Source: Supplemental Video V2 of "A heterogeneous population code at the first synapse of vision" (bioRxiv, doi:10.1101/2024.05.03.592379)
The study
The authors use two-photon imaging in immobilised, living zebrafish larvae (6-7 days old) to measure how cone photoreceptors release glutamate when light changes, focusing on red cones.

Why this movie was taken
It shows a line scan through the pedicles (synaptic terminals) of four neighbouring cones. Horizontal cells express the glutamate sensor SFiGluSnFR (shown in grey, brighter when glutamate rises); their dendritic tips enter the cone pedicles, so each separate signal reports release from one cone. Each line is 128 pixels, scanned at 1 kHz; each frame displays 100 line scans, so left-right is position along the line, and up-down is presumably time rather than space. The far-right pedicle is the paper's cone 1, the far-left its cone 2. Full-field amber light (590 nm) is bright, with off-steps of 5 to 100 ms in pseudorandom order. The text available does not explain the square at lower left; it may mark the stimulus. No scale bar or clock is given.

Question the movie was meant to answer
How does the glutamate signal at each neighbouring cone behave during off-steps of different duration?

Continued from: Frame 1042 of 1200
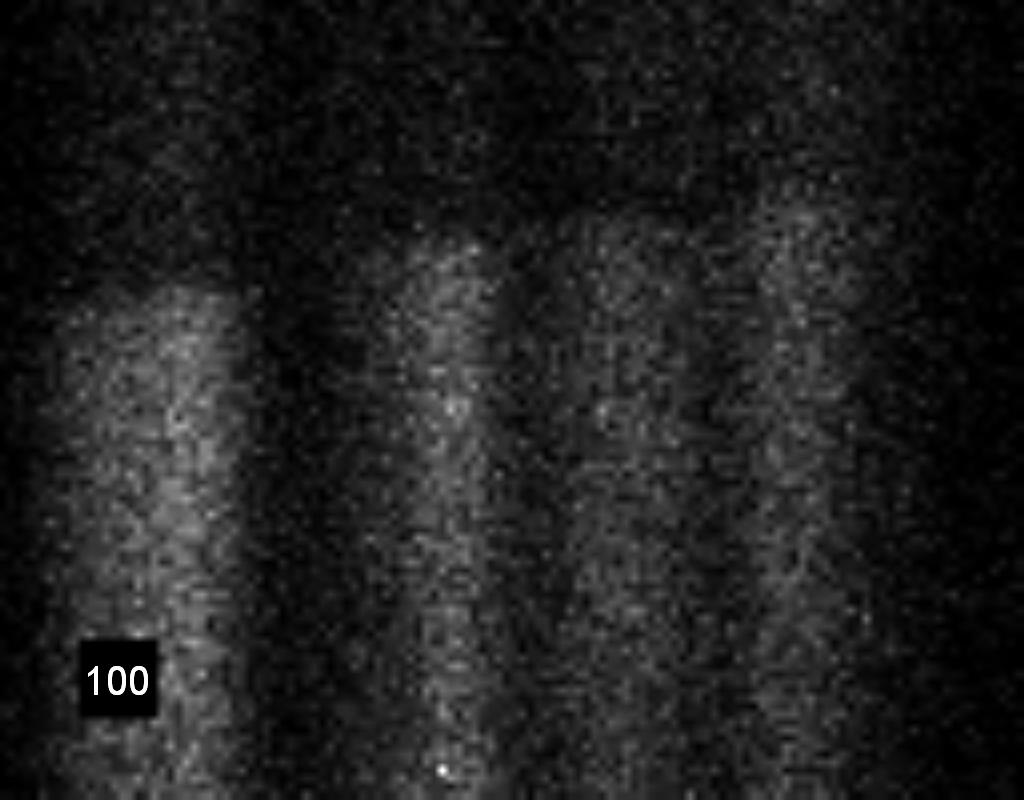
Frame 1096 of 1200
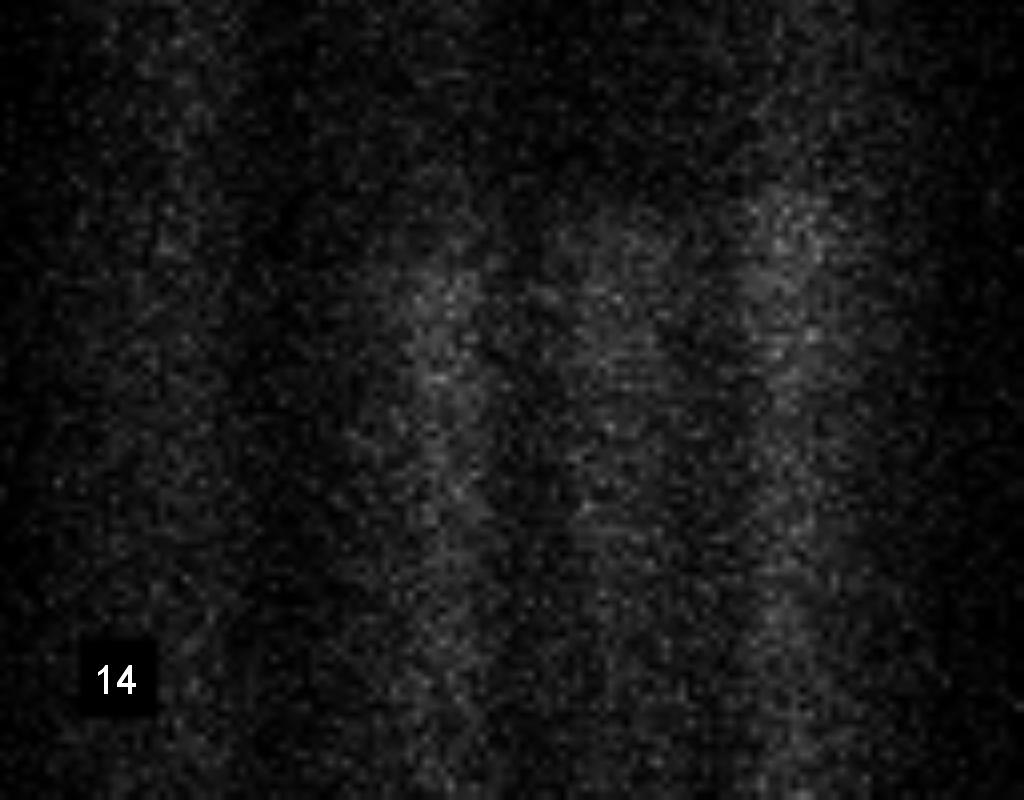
The cones near threshold now release in intermediate amounts, so their recruitment is steep but not a pure switch. After 10 ms of darkness, one trial drives no clear response, while another clearly raises cone 1 near line 25 and its neighbour by about a third of that neighbour's full jump. This 14 ms step recruits the first three cones, near lines 24, 27 and 33, and leaves cone 2 without a dark-locked jump. The cone beside cone 2 brightens less, and with a softer edge, than after 16 ms, though it starts at about the same line; in the previous 14 ms step it did not join at all. Slightly less depolarisation probably opens fewer calcium channels, so fewer vesicles fuse together.

In the light-on block just before, SFiGluSnFR at cone 2 brightens modestly near line 45, then fades, while its neighbours do not. Release under steady light favours spontaneous calcium-channel opening and gives further reason to doubt delayed feedback, although the preceding dark step could still have some influence.

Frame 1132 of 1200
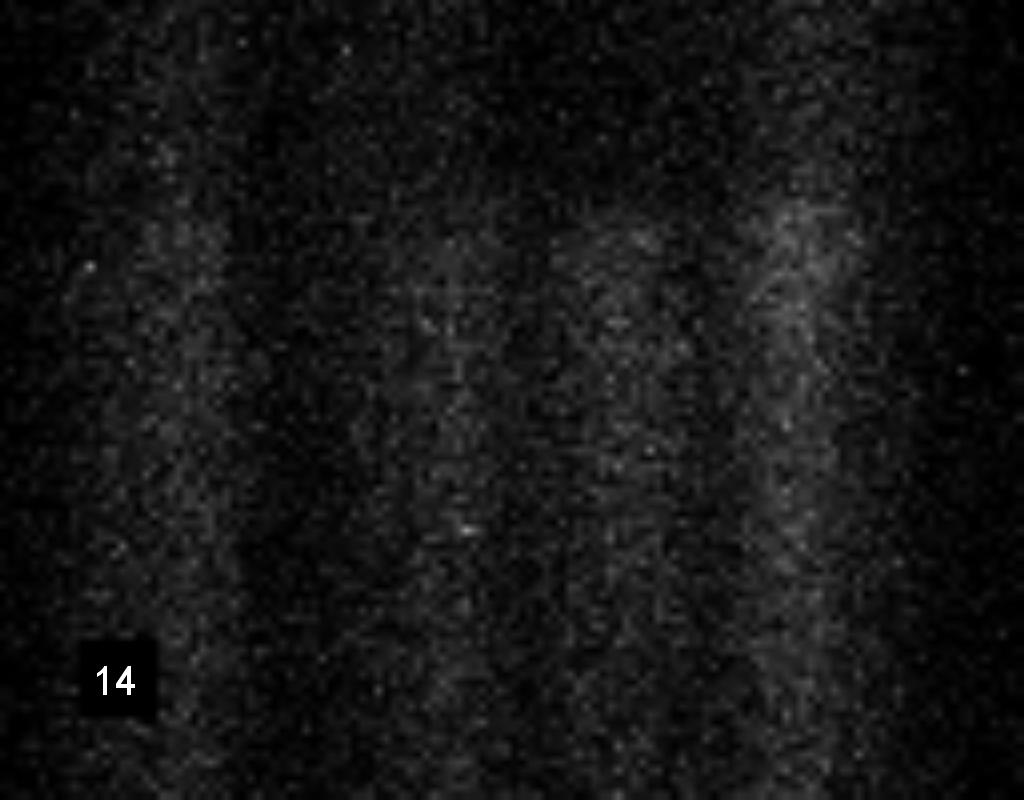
The cone beside cone 2 releases roughly half to two-thirds as much glutamate this time as it did from the last 14 ms step I described, while cone 1 and its neighbour again respond. SFiGluSnFR at cone 1 jumps near line 25, at its neighbour about 2 ms later, and at the next cone a few milliseconds after that. Identical steps therefore recruit the cones to different degrees, as expected if chance calcium-channel opening and vesicle readiness decide marginal trials.

Cone 2 has become easier to trigger. A 20 ms step (frame 1109) made it jump near line 31 by more than half of its full release, with all four cones joining. It brightens modestly near line 28 here and near line 31 after 12 ms, but shows no clear jump with 18 ms. These onsets lie close to its strong one after 100 ms, near line 33 and about 9 ms after cone 1. Spontaneous release fits the lack of steady increase with duration. Yet repeated rises at the dark-evoked time suggest that slight depolarisation raises the chance of release, so my split between dark-evoked and spontaneous bursts in cone 2 was probably too clean.

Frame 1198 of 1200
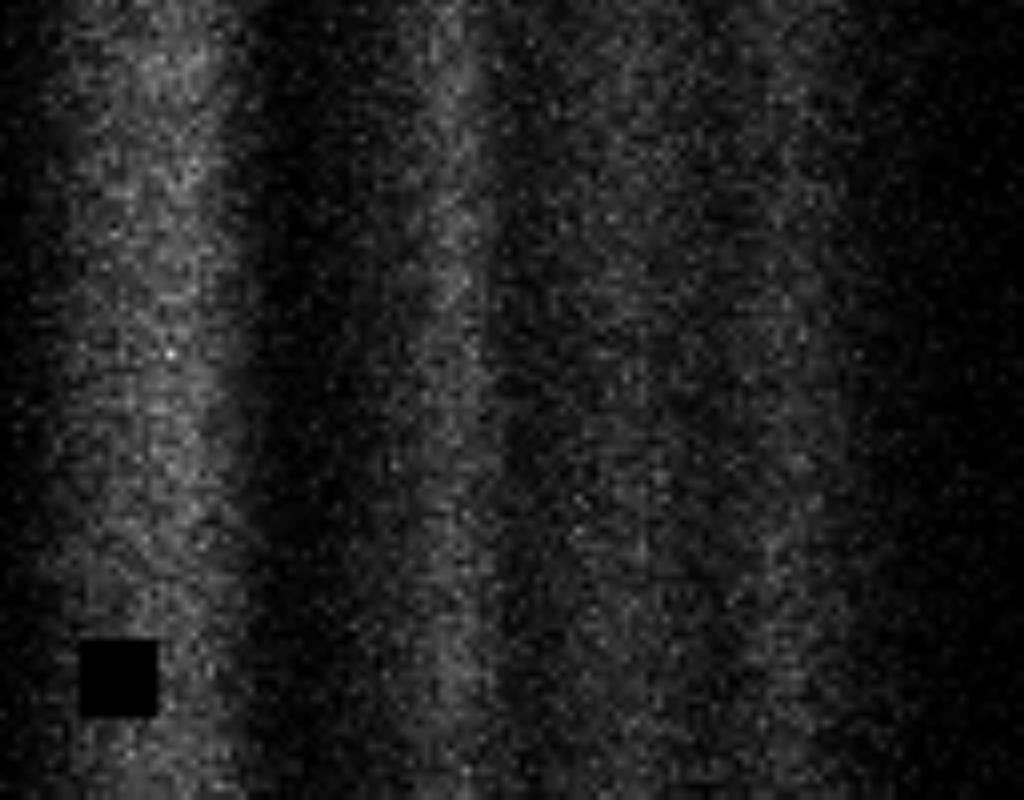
All four cones have returned to continuous glutamate release, as expected in prolonged darkness, when open cGMP-gated channels hold them depolarised and their ribbons release steadily. The black square without a number marks sustained darkness. It came twice (frames 1141–1160 and 1181–1200), with light between, and here the blocks run on continuously. In the first dark period release starts near line 24 at cone 1, 26–28 at the middle cones and 36 at cone 2, matching the numbered steps, so those steps probably begin at the top of their blocks and the lines approximate latency. Light then cut release at every pedicle within about 100 ms, and darkness restarted it in the same order, a few milliseconds later.

Release overshoots in darkness and then relaxes to a tonic level. Cone 1 loses about 60% of its rise, the others roughly a third, so cone 1 ends only modestly bright while cone 2 is again the brightest. Cone 1 therefore seems to burst quickly and relax to weaker tonic release, perhaps as its ready vesicles run down or its calcium current inactivates, whereas cone 2 sustains release. Unequal sensor expression still prevents ranking their absolute rates. The near-complete return shows that light suppression, not bleaching, caused the early dimming.

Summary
Cones release glutamate tonically in darkness, because open cGMP-gated channels depolarise them and keep calcium channels at their ribbons active. Light closes those channels and suppresses release. All four pedicles show strong SFiGluSnFR signal in initial darkness, lose it within about 100 ms of the first light (frame 21), regain it in darkness at 1141, lose it in light at 1161 and regain it at 1181. The suppression is therefore largely reversible. A brief dip in frame 1 accompanies the start of scanning in darkness.

In between, brief off-steps trigger abrupt bursts that fade over tens of milliseconds, but not at once. Through frame 121 no step drives an abrupt response, not even three of 100 ms. Responses then appear (125–133), grow and speed up: for long steps cone 1's onset moves from about line 50 to line 25 and cone 2's from about 60 to 36. Light adaptation of phototransduction is the likely cause. Once settled, the middle cones follow cone 1 by about 2–6 ms and cone 2 by about 10–15 ms. Each block is shown for two frames and the step blocks are excerpts, so I give frame numbers. The same onsets in continuous darkness (1141) suggest that steps begin at the top of their blocks, making lines approximate latencies in ms.

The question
Each cone raises glutamate more reliably as darkness lengthens, but neighbours differ in how much they need. Each duration is repeated 25 times. In the later half of the movie, cone 1 responds to most 10 ms and nearly all 12 ms steps, cone 1's neighbour to about half of 10 ms and most 12–14 ms steps, and the cone beside cone 2 to about two-thirds of 14 ms steps and nearly all of 16 ms. Cone 2 responds strongly to 18 ms only rarely (673), to most 20 ms steps but usually partly (837, 1109), and to every 30 ms step, though variably (933). It is strongest after 50–100 ms. No shared response to 5 ms appears, even on average. Recruitment is steep but not all-or-none. Cone 1's peak gains little beyond 16–20 ms, while longer darkness mainly prolongs release, most at cone 2 and its neighbour.

The movie answers this well for these four cones. The ranking is clear, but thresholds fall during the recording and vary between trials, so each is a range rather than a value.

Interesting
1. A 50 or 100 ms step seems to weaken the response to the next 14–18 ms step. The two middle cones then release roughly half or less of their usual amount, while cone 1 is barely reduced (597, 705, 1081). Spent vesicles could explain it, or altered light adaptation. Only 12 such trials exist and the gap between steps is unknown. Vary the interval between paired steps while recording pedicle calcium with glutamate.

2. Cone 2 and its middle neighbour release bursts alone, in light-on blocks (451, 635, 1095) and during steps too short to explain them (85, 277), whereas cone 1 and its neighbour show none as clear. Such bursts occur in about 2–3% of light-on blocks at each of the two pedicles, at scattered times and with no clear excess after long steps. Chance calcium-channel opening that synchronises vesicles is the simplest guess, and delayed feedback fits poorly, although horizontal cells can boost cone release locally (PMC3086870). Record in steady light, with and without L-type channel block or suppressed feedback.

3. Cone 1 needs least darkness, starts first and in prolonged darkness loses about 60% of its initial rise, whereas cone 2 needs more and sustains strong release (1042, 1198). Small differences between cones in calcium-channel voltage dependence can change release substantially in salamander (PMC5504102), and modelling of zebrafish UV cones points to differing vesicle transfer rates (PMC8318593). Either could divide the range here, but sensor saturation and unidentified cone types could contribute: in the study's other recording, one of two neighbours releases strongly in light. Calibrate each pedicle's sensor, identify cone types, and record voltage or calcium alongside glutamate.

